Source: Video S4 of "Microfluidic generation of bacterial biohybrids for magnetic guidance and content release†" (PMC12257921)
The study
The authors use droplet microfluidics to make alginate gel particles about 128 µm wide ("biohybrids") that hold nickel-based magnetic particles and E. coli carrying a lac operon-based GFP circuit, in which the inducer IPTG is meant to switch on GFP. They test sensing, magnetic guidance and release of the contents.

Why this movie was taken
It is part of the tests of bacteria outside the gel. The biohybrids were first treated with 110 mM EDTA, which binds the calcium that crosslinks the alginate, to dissolve the carrier; 1 mM IPTG was then added to the free cells. Single panel, fluorescence microscopy with a GFP filter: green reports GFP, a cytoplasmic protein in these cells. One image every 10 min over 240 min; the file has 24 frames and no printed clock, so the exact times of the first and last frames are unsure. Scale bar 100 µm. No uninduced control is shown in this movie. The paper does not say what the rings and dark spots in the frames are.

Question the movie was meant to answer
Does GFP fluorescence in the free bacteria change over time after IPTG is added, and if so how and where in the field?

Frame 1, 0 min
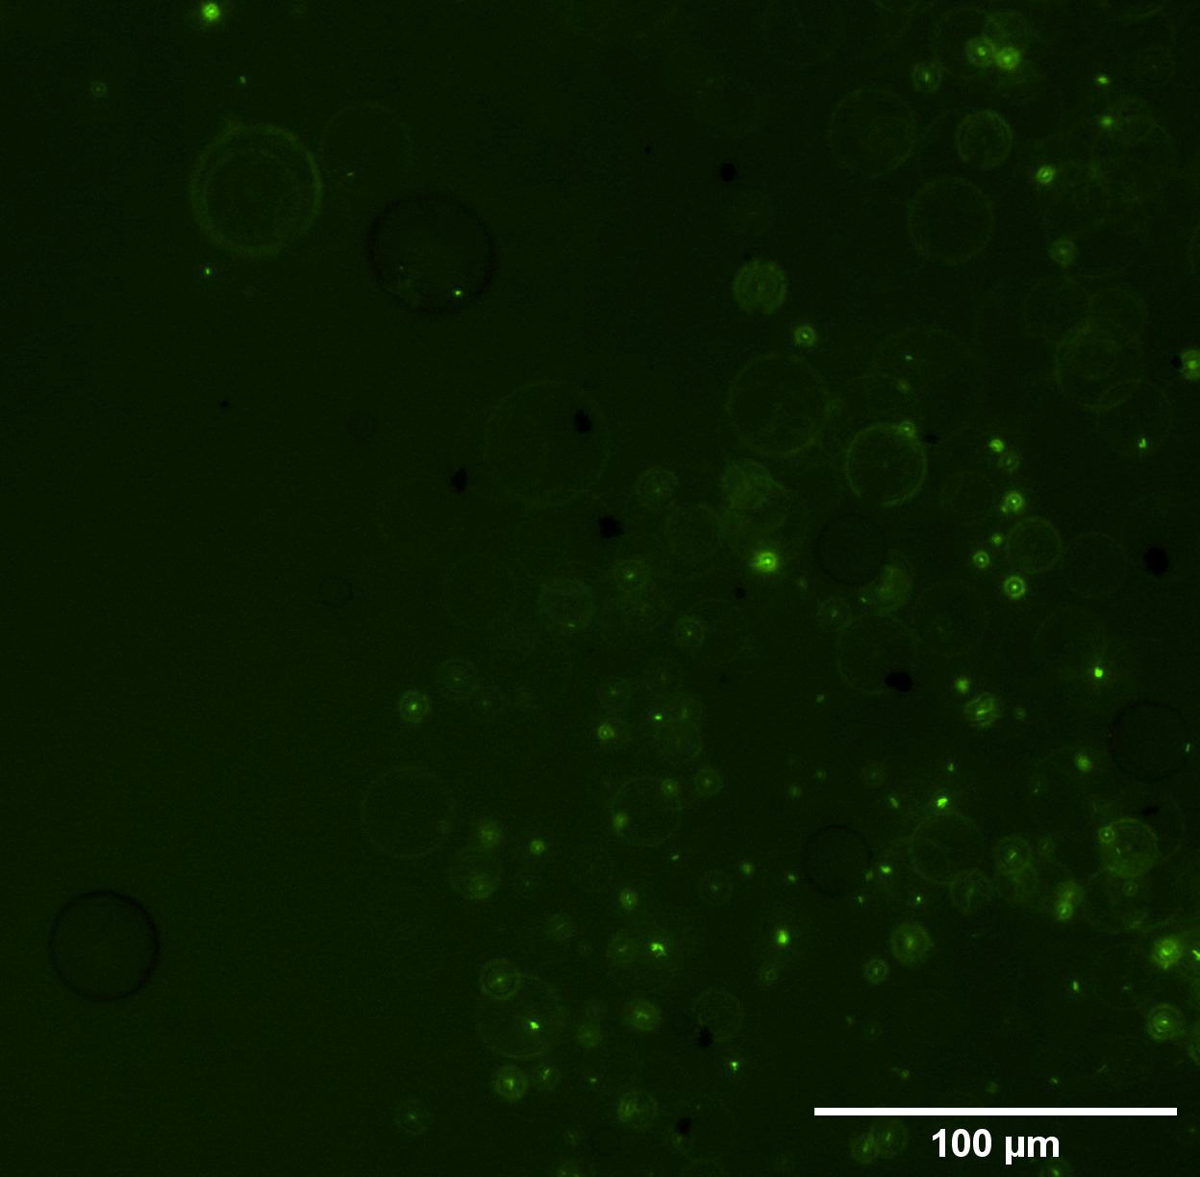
The system is a population of engineered *E. coli* whose GFP gene is under lac control. Normally LacI repressor sits on the operator and blocks transcription; IPTG enters the cell, binds LacI and loosens it from the DNA, so GFP is made, folds and matures using oxygen. Signal should therefore rise over tens of minutes, provided the cells are still energised. The experiment asks whether cells freed from alginate can still do this. EDTA dissolves the gel by taking its calcium, but it is known to strip divalent ions from the outer membrane too, so the treatment itself may stress these cells.

At this first frame some bacteria already contain GFP: sharp specks about 2-3 µm long, the size of single cells or pairs, shine unevenly in brightness. This could be leaky repression, GFP made earlier, or induction before imaging began. Many ringed spots are probably cells above or below focus, so their brightness cannot be compared directly with the specks. The cells are scattered through one side of the field while the other is nearly empty, and no intact 128 µm carrier is evident, consistent with release, although unlabelled gel could go unseen. The opaque spots may be magnetic particles; the large dark-rimmed circles remain unidentified.

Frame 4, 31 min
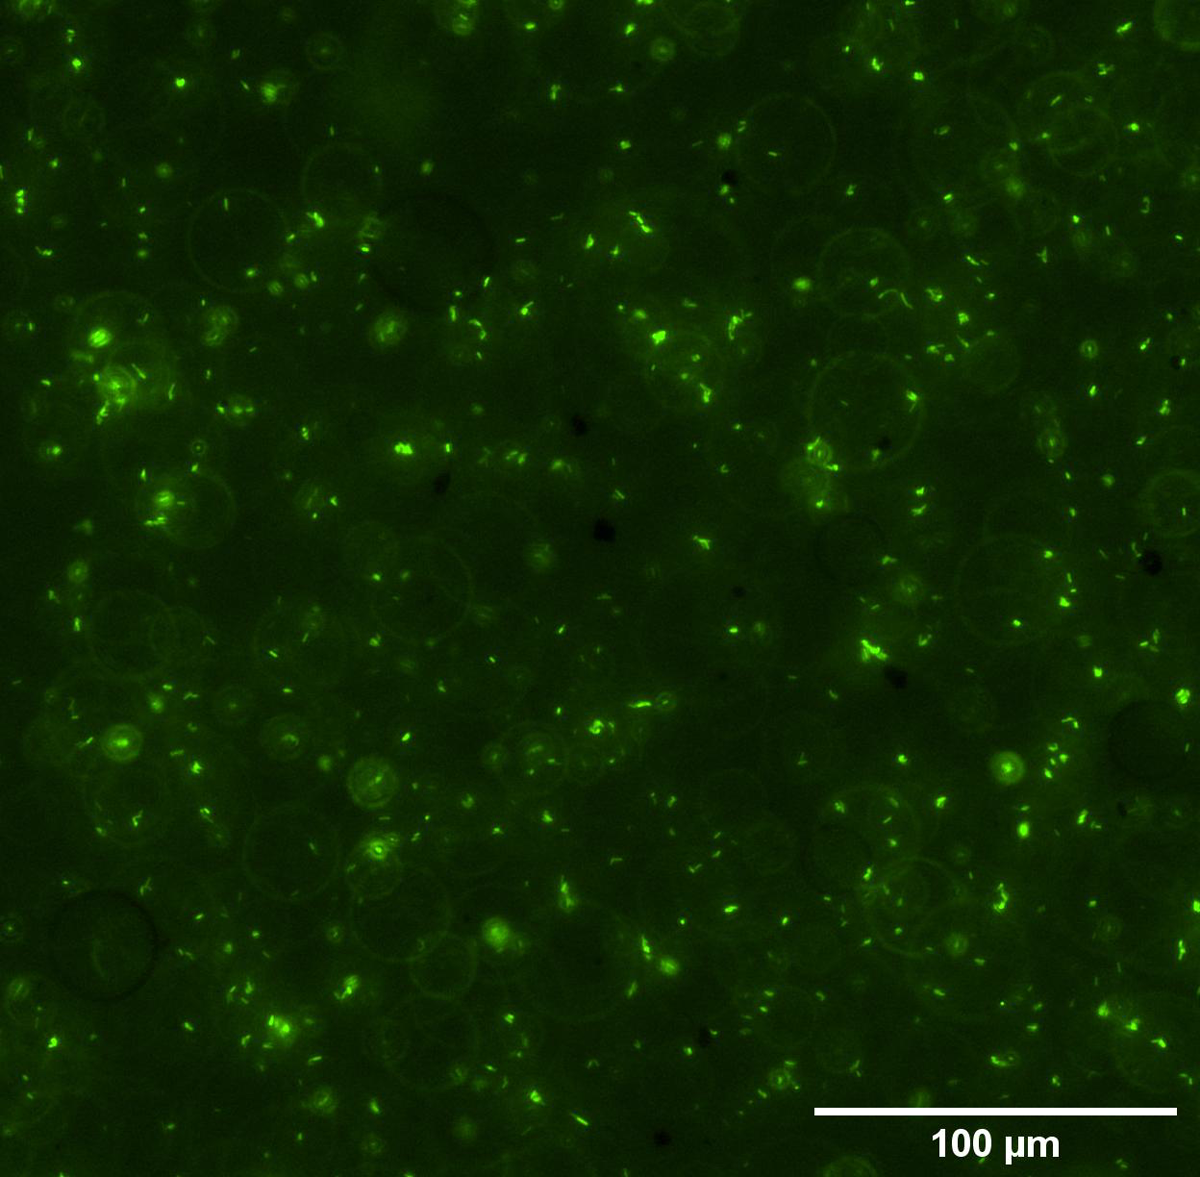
The freed bacteria are spreading through the liquid and collecting at the focal plane. By 10 min they have entered the nearly empty side of the field, and by 31 min the emptiest part, a little over a third of the field, has gone from 3 fluorescent rods or groups to about 100, with about 300 in the whole field. The opaque spots barely move, so the same area is still in view. Division cannot fill empty space this fast: even well-fed *E. coli* need about 20 min to double. Arrival by flow and settling is the likelier cause, and the shift from mostly ringed spots to sharp rods supports the idea that rings are out-of-focus cells.

Some groups stay in place from 10 to 31 min, so those cells have probably stuck to the surface. They do not brighten, and isolated rods are on average as bright at 31 min as at 0 min. Most newcomers appear at full brightness within one 10 min step rather than glowing up in place, so the field's added GFP signal comes from more cells in focus, not from dim cells switching on where they lie. A few curved threads about 10 µm long could be elongated cells or short chains.

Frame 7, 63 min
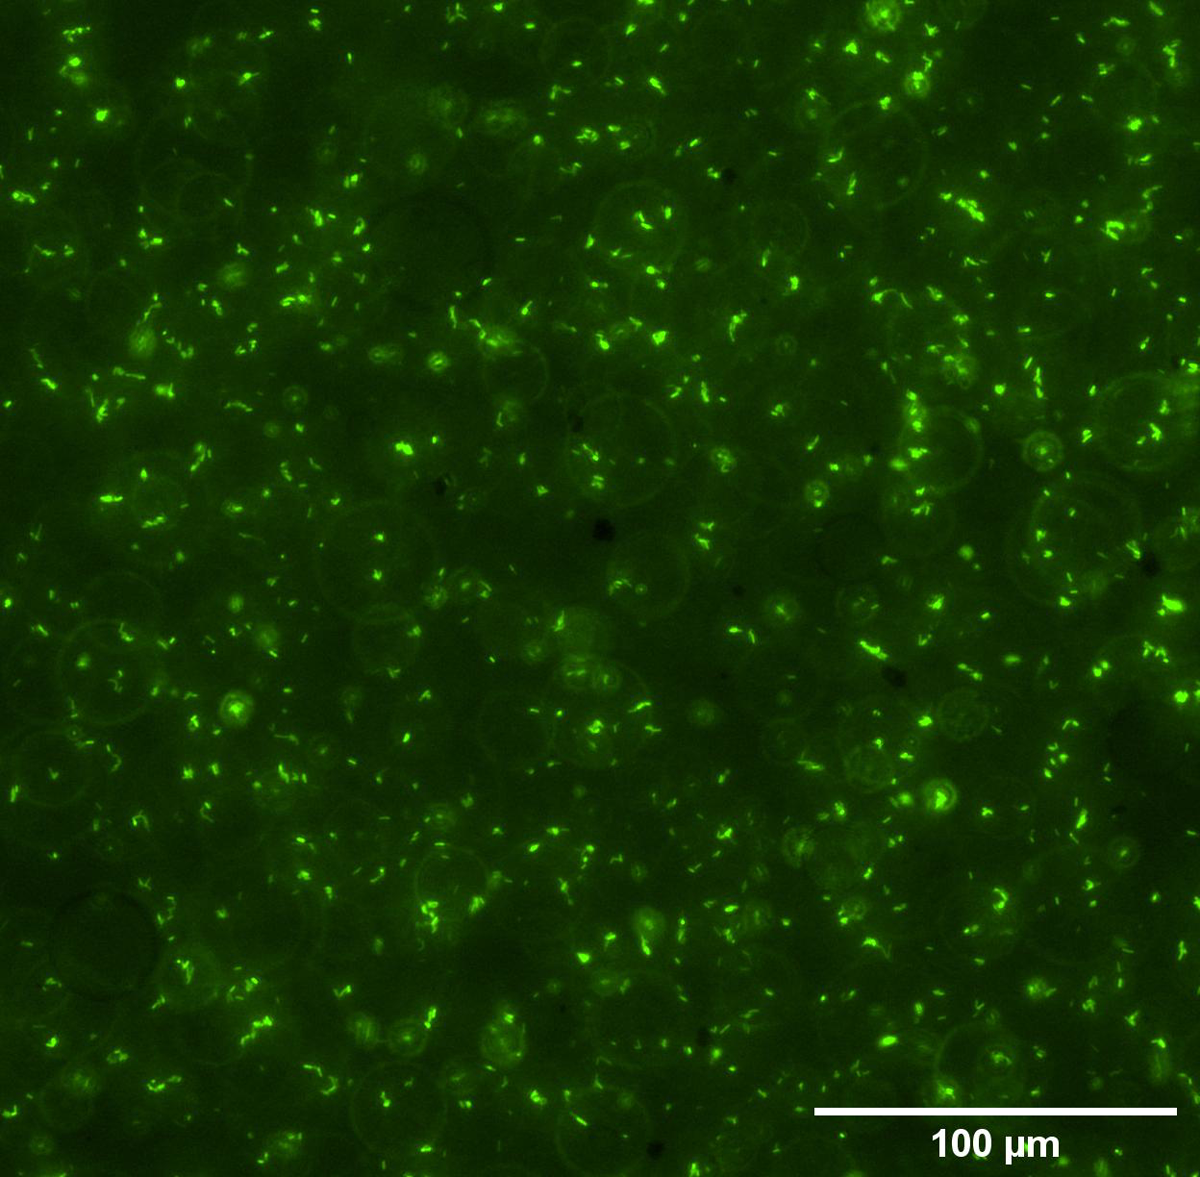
The freed bacteria keep settling and sticking, so the surface population becomes denser across the whole field, from about 300 to about 500 rods and groups. New cells and small groups appear ready-made between frames, then usually hold their place. A row of clumps fills in by 42 min, for example, and is still there at 63 min, with more signal around its upper end. The faint rings change position in every frame, as expected if they are unattached cells still drifting in the liquid, a reservoir that keeps supplying the surface. Some clumps enlarge after landing, probably because later arrivals lodge against them, though division within clumps cannot be excluded.

Growth looks slow at best. A curved thread about 10 µm long keeps nearly the same length and shape from 31 to 63 min, and many isolated rods stay single. EDTA stress or poor nutrients could explain this, but neither is tested here. Isolated rods that have already attached keep their brightness to within a few per cent over this interval once the haze around them is subtracted, so no per-cell rise in GFP shows yet. The increase is in cell number.

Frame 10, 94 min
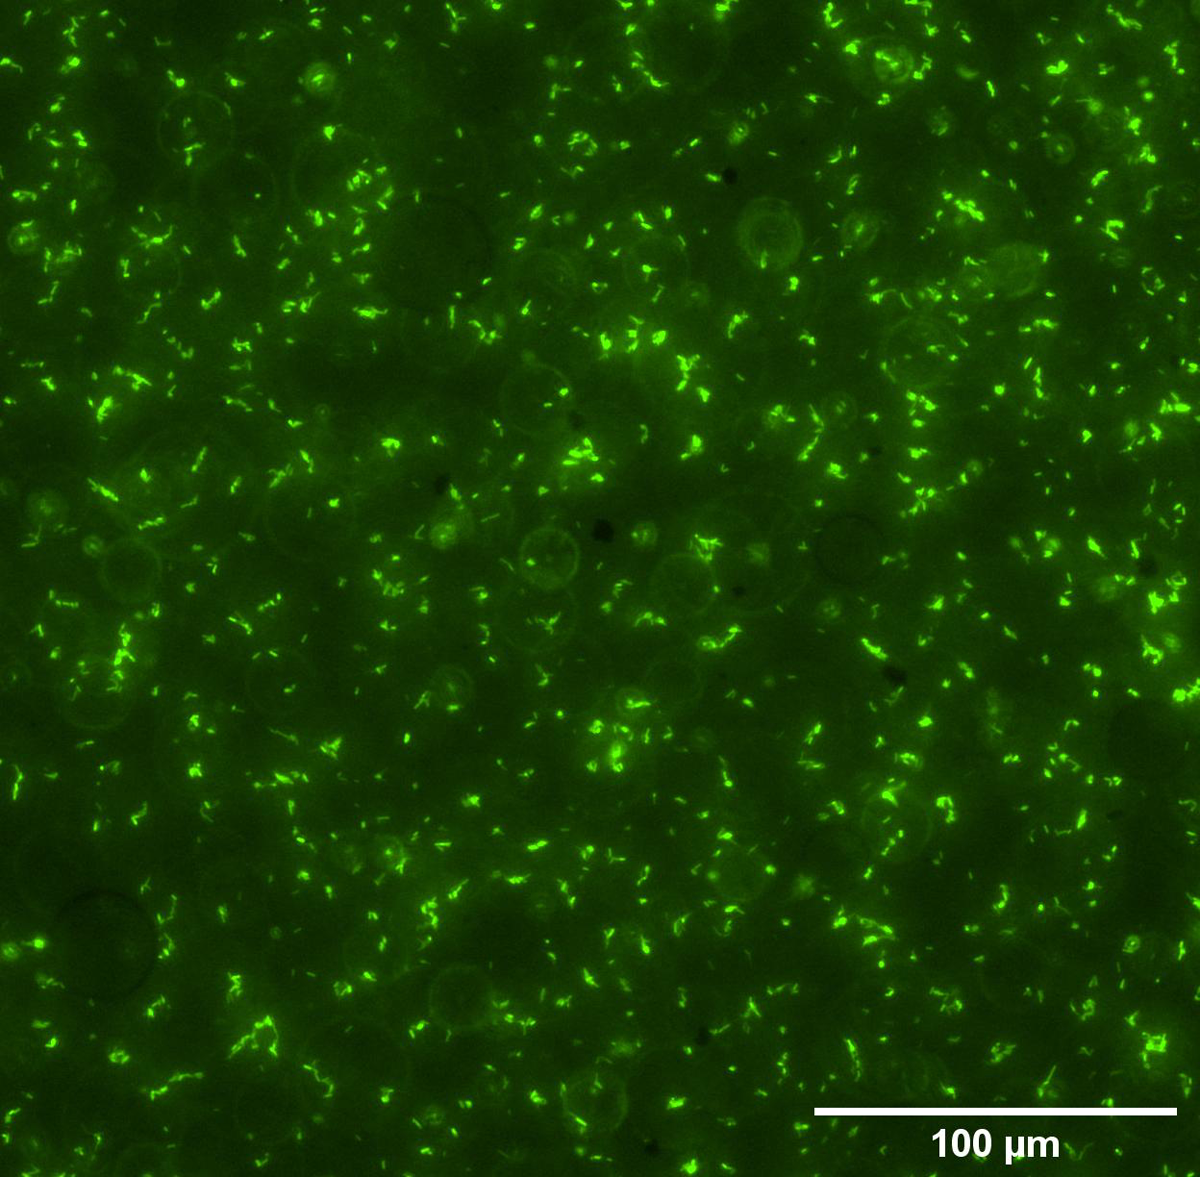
The freed bacteria are building up increasingly as clusters, probably because cells and small preformed aggregates keep settling onto or beside those already attached; the number of large clusters roughly doubles between 63 and 94 min. Near the large opaque spot, a loose pair of groups becomes a packed set of rods between 73 and 83 min, too many in 10 min for division alone, and then holds its place. Nearby, a blurred bright patch at 73 min gives way by 94 min to a sharp clump close by, as expected if an aggregate sank into focus. Out-of-focus spots are about a third fewer than at 63 min, so the drifting reservoir may be running down.

Other clusters gain rods more gradually, and a short chain lengthens, so some growth and division is possible alongside capture. It is not general: one compact group beside another opaque spot keeps its size and shape throughout. Its total GFP signal stays within about 3%, and isolated attached rods hold theirs just as steadily, so there is no sign of IPTG-driven GFP build-up in cells already on the surface. The rising total signal follows cell number.

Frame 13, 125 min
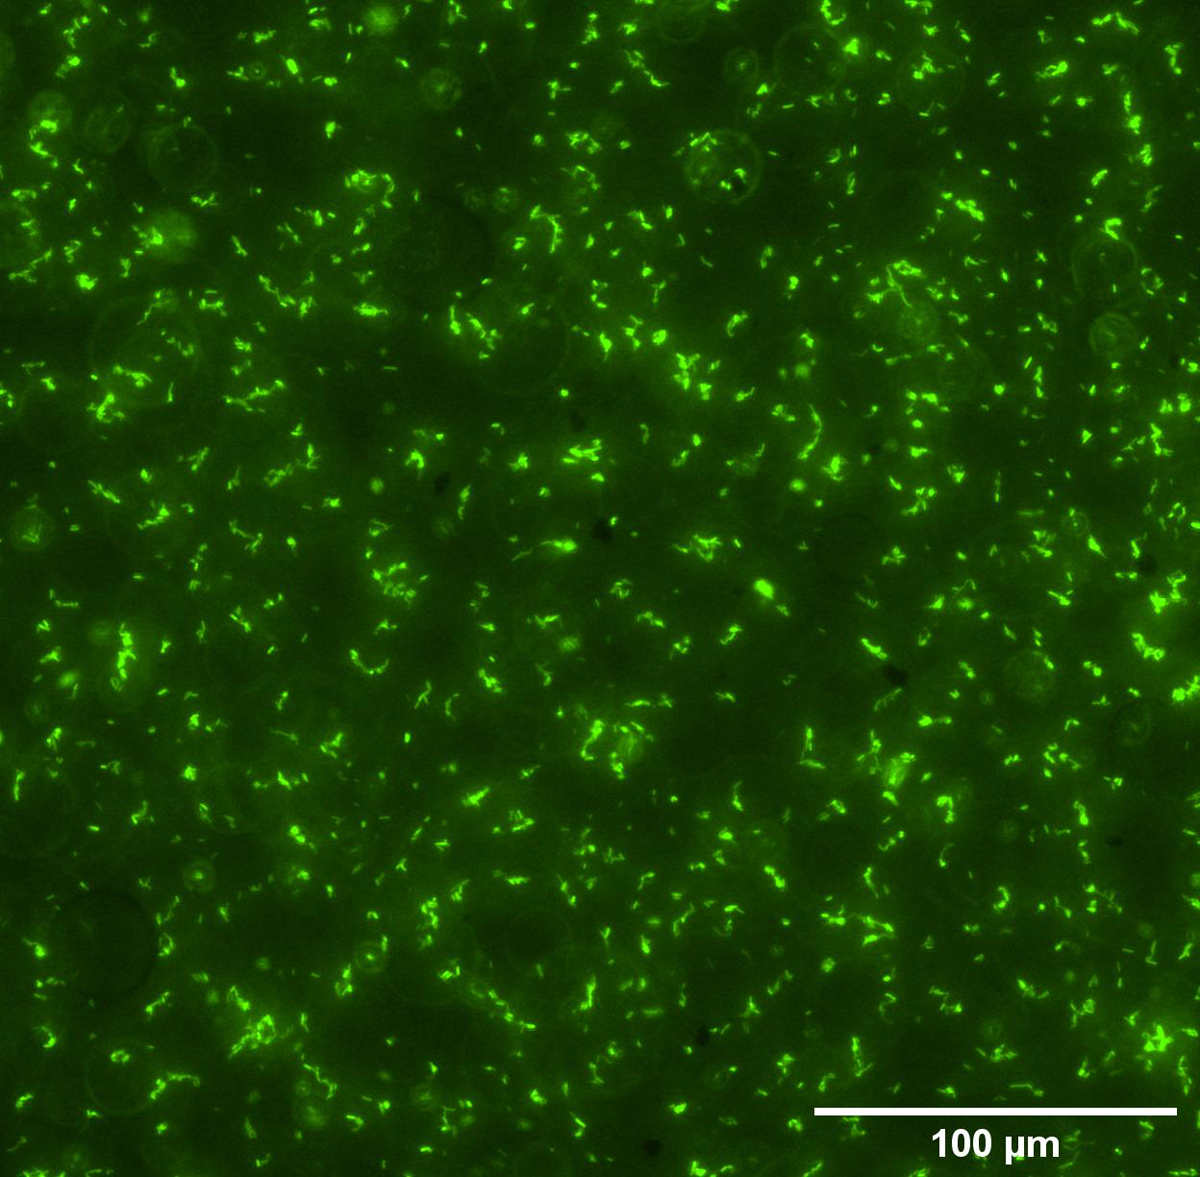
The freed bacteria are still settling, and much of what now lands is multicellular: preformed chains and clumps as well as single cells. Two sites show this directly. Ringed, blurred spots at 104 min are replaced by sharp, bent chains of rods at or beside the same places by 115 min, and both chains are still there at 125 min. This strengthens the reading of the smaller rings as out-of-focus cells or aggregates. Fresh rings and blurred clumps keep appearing, so the drifting supply lasts, but it is thinner than in the first hour: the count of separate rods and groups rises only about 10% in this interval, while total GFP signal rises about a quarter as clusters fill in.

The aggregates may be small colonies that grew inside the gel, or cells held by leftover alginate; the movie cannot tell. Attached clusters also fill in, and one short row lengthens and branches, where capture and division could both contribute. A compact group beside an opaque spot and isolated attached rods keep steady brightness. Newly landed single cells already contain GFP and are no brighter than those that landed in the first half hour, so longer exposure to IPTG has not visibly raised their GFP.

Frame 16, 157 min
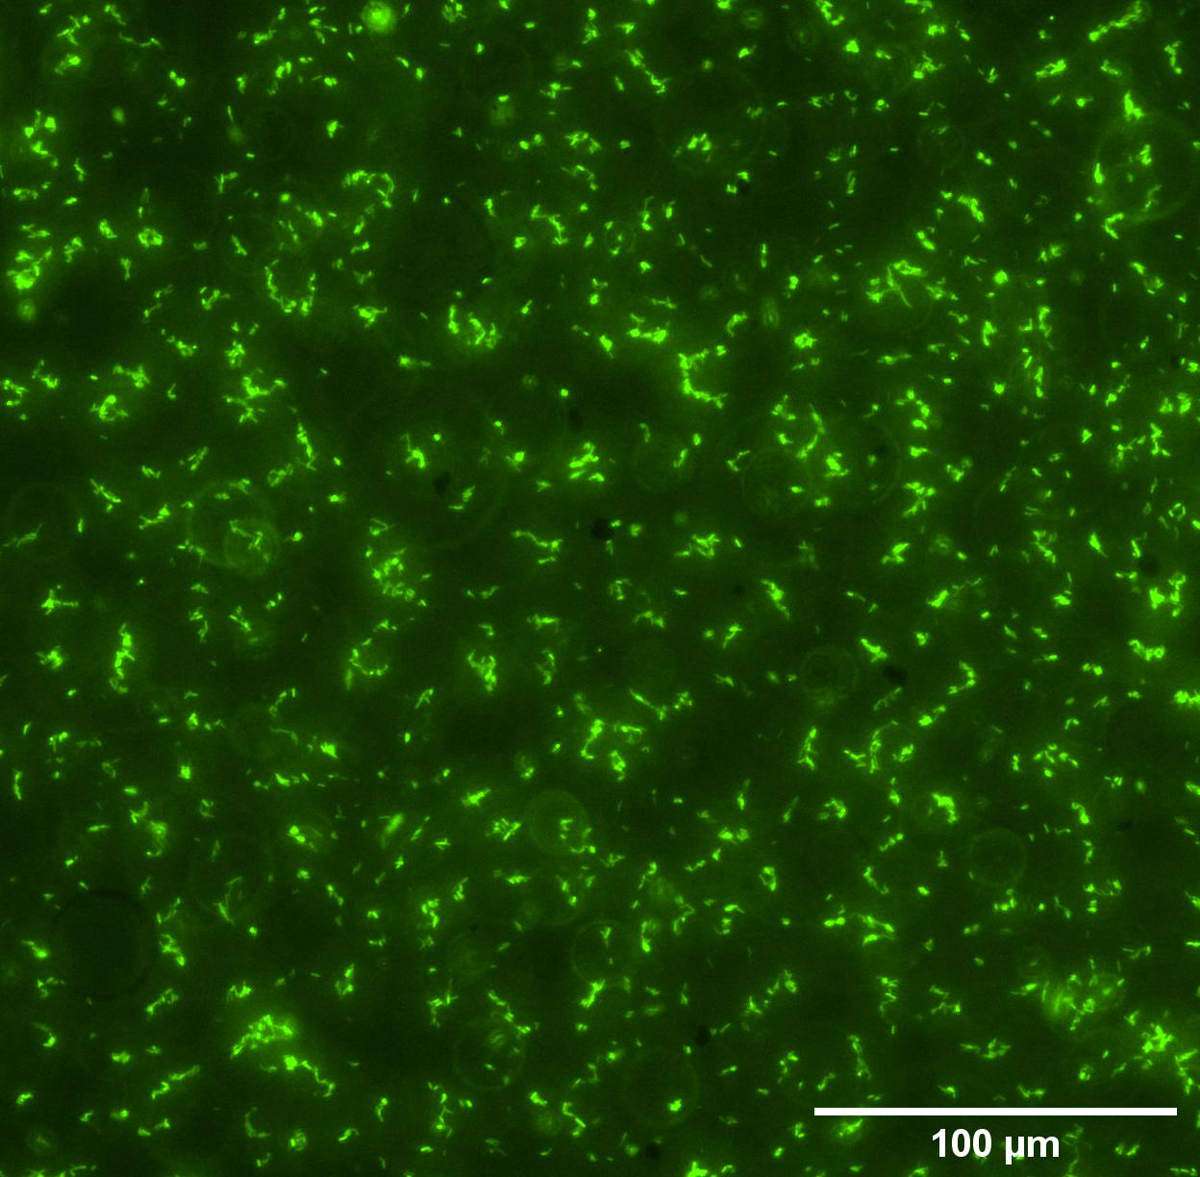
The freed bacteria keep adding to attached clusters, mostly by landing as aggregates; the number of separate groups has stopped rising, while the GFP signal they carry grows by about 15%. A blurred clump above a branched group at 146 min is gone by 157 min, and the group now carries a packed knot of sharp rods where it hung. A hazy patch at 125 min likewise gives way to a sharp chain at 136 min. Fresh rings show that cells or aggregates are still drifting, though fewer than before.

Some chains become more curved. One bent row gains rods and nearly closes into a loop about 13 µm wide by 146 min, then holds that form. A short arc also gains cells opposite its open side. Growing chains may be buckling, or cells may be lodging around something round and unlabelled, such as residual gel; the movie cannot decide. The gradual filling leaves room for some division.

The compact group beside the opaque spot holds still to 136 min, then shifts shape and spreads over about a sixth more area by 146 min, with a matching gain in signal: more or flatter-lying cells rather than brighter ones. Isolated attached rods keep the brightness they had at 31 min, so no IPTG-driven rise per cell has appeared.

